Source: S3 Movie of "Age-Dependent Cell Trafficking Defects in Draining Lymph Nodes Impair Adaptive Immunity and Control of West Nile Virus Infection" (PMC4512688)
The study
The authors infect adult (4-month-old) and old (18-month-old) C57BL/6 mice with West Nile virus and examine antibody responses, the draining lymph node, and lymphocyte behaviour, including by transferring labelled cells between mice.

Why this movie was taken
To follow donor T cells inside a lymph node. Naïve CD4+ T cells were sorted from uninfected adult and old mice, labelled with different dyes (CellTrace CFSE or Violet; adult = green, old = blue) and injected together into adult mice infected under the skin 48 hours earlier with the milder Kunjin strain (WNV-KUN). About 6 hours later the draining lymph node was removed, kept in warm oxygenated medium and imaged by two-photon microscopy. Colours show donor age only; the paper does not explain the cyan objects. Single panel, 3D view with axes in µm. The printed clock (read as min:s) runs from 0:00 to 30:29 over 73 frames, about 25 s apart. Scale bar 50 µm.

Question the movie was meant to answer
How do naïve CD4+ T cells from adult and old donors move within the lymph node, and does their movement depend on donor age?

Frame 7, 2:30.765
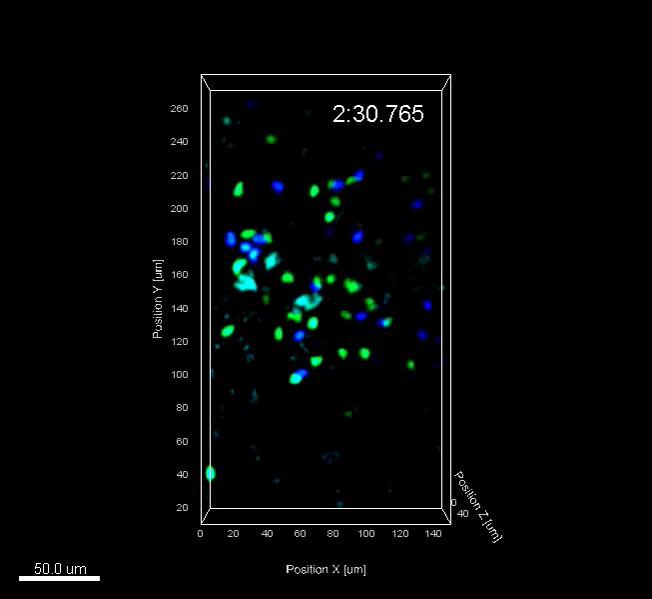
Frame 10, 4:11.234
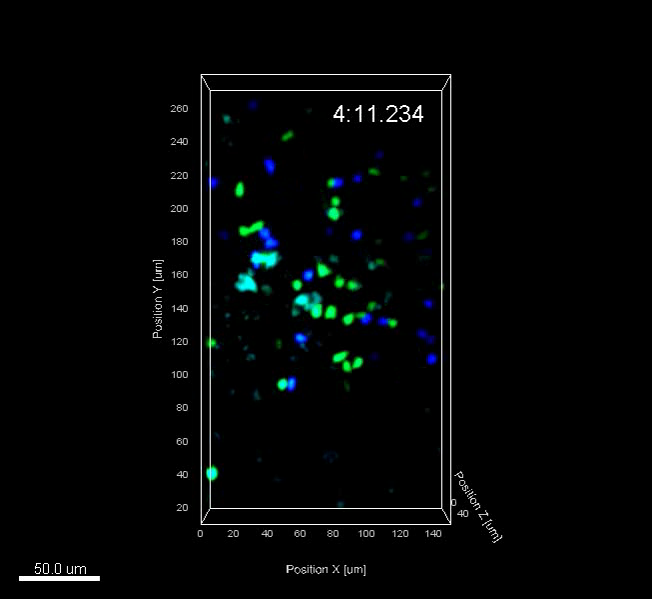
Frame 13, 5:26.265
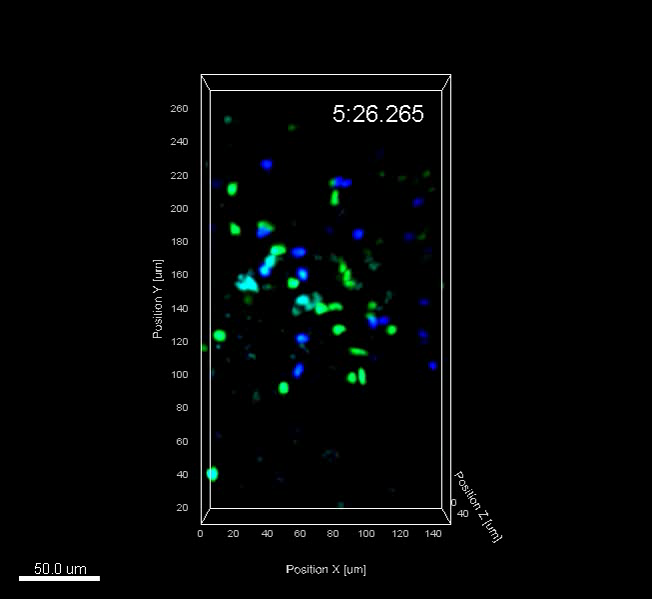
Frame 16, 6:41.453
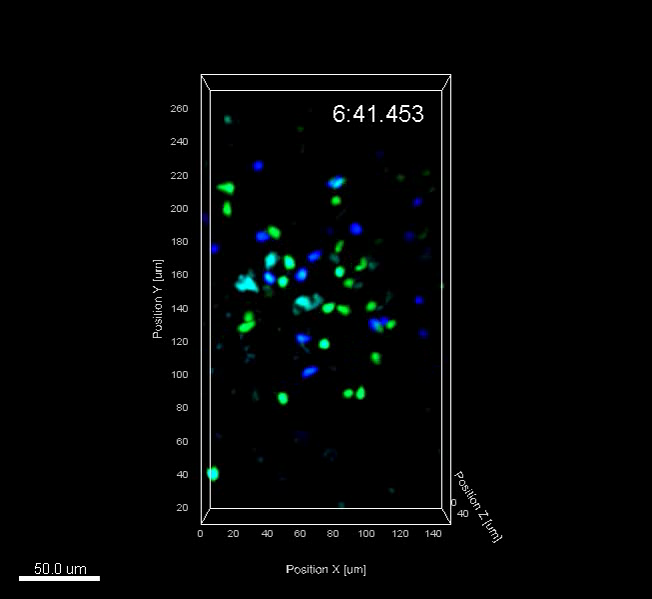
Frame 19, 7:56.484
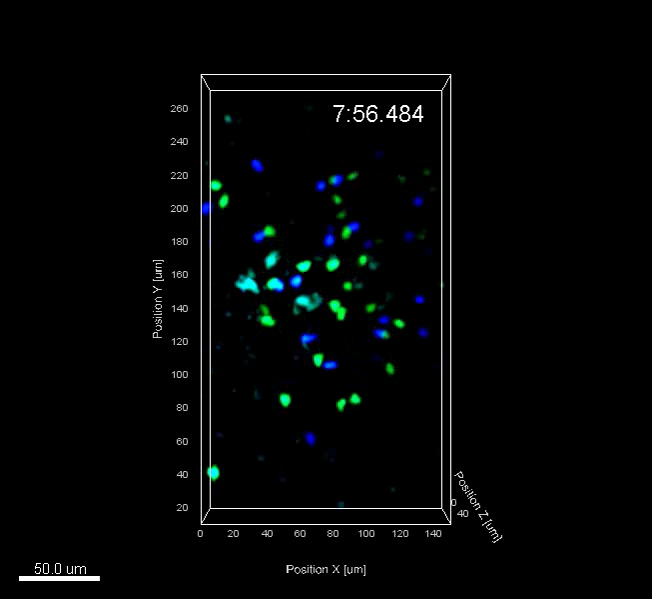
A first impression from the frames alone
One old cell appears to stay parked for about 11 minutes, then starts a long, steady run. Seen: from about 2:30 to 13:48 an old cell stays stretched but almost in place below the central body, shifting only a few micrometres. It lies on faint, stationary, thread-like dual signal. By 14:38 its long axis has turned toward its later path. An old cell then climbs past the central body and on toward upper left, roughly 60 µm net in about 10 min. The notes described these pieces separately; read together they look like one cell. Known: naive T cells normally pause for only minutes between runs. Inference: this could be long engagement with an unlabelled dendritic or stromal process followed by release, so some 'parked' old cells may be held rather than defective. Identity is least certain at the crossing of the central body (frames 40-46).

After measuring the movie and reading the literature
A parked old T cell later moves off
One T cell from an old mouse stayed within about 5 µm of one spot for around 12 minutes, then left, and probably the same cell travelled about 66 µm in under 10 minutes; what held it cannot be told from this movie.

Two needed tests could not be run: depth tracking through the crossing, and any label for what might hold the cell. So this is one cell in one movie, with the long run joined to it by inference.

Naive T cells normally crawl through a lymph node in bouts, pausing and setting off again. The first reader thought one old-donor cell sat unusually long and then ran. The stop is real. Just below the central cyan body the cell stays within 4.6 µm of its mean position for 11.7 min (frames 7-34), sliding about 8 µm and back while the tissue does not drift. At frames 34-35 its long axis swings upright and it leaves, covering 12.5 µm by frame 40.

The weak link is the crossing. A full spot below the body (frame 40), a thin streak through it (41) and a small spot above it (42) suggest one path. The emerging cell then runs at 9.9 µm/min, almost straight; joined, frames 35-58 give 66 µm net in 9.6 min, and tint and size later return to parked values. Against this, my tracker did not join the halves, the spot halved in area and lost its green tint, and another old cell had gone into the same body and faded by frame 35. I put a single cell at about 75%.

Long engagement followed by release is untested. A faint fixed thread lies beside the cell before and after the stop, but depth is unknown and nothing marks dendritic or stromal cells. Polyclonal T cell-dendritic cell contacts usually last under 5 min (PMC6682365), yet pauses without specific antigen are documented (PMC5747518). The nearest result is PMC10672806: naive cells alternate confined and moving phases, with a median confined time of 1.6 min. What is left is a long single example in an old-donor cell.

The source paper partly contains it: S4 Fig F plots what is by position this cell as a short blue track, ending at 12:07, before departure. Figs 4, 5 and 7 give population values or other cells.

No wider claim holds. Four old tracks stayed put for 30 min or more, one adult cell may show a shorter stop and run, and counts by age are spoiled by swaps and static objects. The other movies cannot test it.

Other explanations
1. Identity swap with a second old cell. That cell came from the upper left, merged with the cyan body at frames 26-31 and faded by frames 34-35 (blue-excess area 134 to 35 px). It could have re-emerged at frame 42, 3 µm from where it was lost, with the parked cell staying hidden. For: two old cells go in, only one clearly comes out; purer tint on exit. But the second cell was greener than the parked one (G/B 0.37-0.6), so the purer exit colour fits it no better. Against: no blue excess over the body at frames 35-37, and the frame-41 streak continues the parked cell's path. About 23%. Even so, the parked cell leaves its spot.
2. Held by a dendritic/stromal process and released. For: a stationary thread adjoins the cell, and 12 min exceeds usual polyclonal T cell-DC contacts (<5 min, PMC6682365). Against: no label for either cell type, depth relation unknown, similar specks elsewhere. About 35% as the cause, untested.
3. Cell-intrinsic pause or crowding. For: pauses occur without specific antigen (PMC5747518). About 50% as the cause, untested.
4. Movement in depth making it look parked: Bmax, area (128-145) and tint (0.17-0.32) stay steady during parking, though Bmax is saturated at 255 and so weak evidence. About 8%.
5. Drift or stuck frames: excluded.

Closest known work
Nearest: PMC10672806 (opened, passages): naive T cells in uninfected lymph node alternate confined and moving phases; median confined time 1.6 min, confined ratio 0.15. Same behaviour; definitions differ. Left as new: one unusually long example (~12 min) in an old-donor cell, single case.
PMC5747518 (opened, passages): stop-and-go motility without specific antigen, pauses coinciding with Ca2+ signals; not aged cells.
PMC4512688 (source, opened): parked phase tracked; release not described in the passages and figures read.
PMC6682365 (opened, passages): polyclonal CD4 T cell-DC contacts under 5 min, antigen-specific ones longer; peptide-loaded DCs.
PMC9261404 (opened, passages): young naive T cells slowed and confined near collagen in aged nodes; there the host is old, here the donor.
PMC2423365 (opened, passages): DC-CD4 contacts in malaria, mainly in vitro; not close.
PMC4755752, PMC4865483 (search abstracts only): stromal/DC control of T cell movement.

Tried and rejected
Age comparison of long stops: raw tracks confined (radius 5 µm) >=8 min were 12 of 35 old and 13 of 60 adult, median longest dwell 4.6 vs 4.2 min, but these include dim static objects, cyan bodies and tracker swaps, so no age claim is made in either direction. Many cells stayed confined with no release seen: 4 old tracks held for 30 min or more, so release is not shown to be usual. Apparent stop-then-run tracks that were swaps: adult at (198,336), a static cell that stays after another passes; adult near (282,290), which jumps to an old cell and the cyan body. One adult cell (about 5 min slow from frame 14, then 48 µm) may be a genuine shorter case, so the pattern may not be special to old cells. Rejected: the lower-left old cell as the departed cell; drift. The thread's brightness trace was contaminated by passing green cells; its presence rests on images.

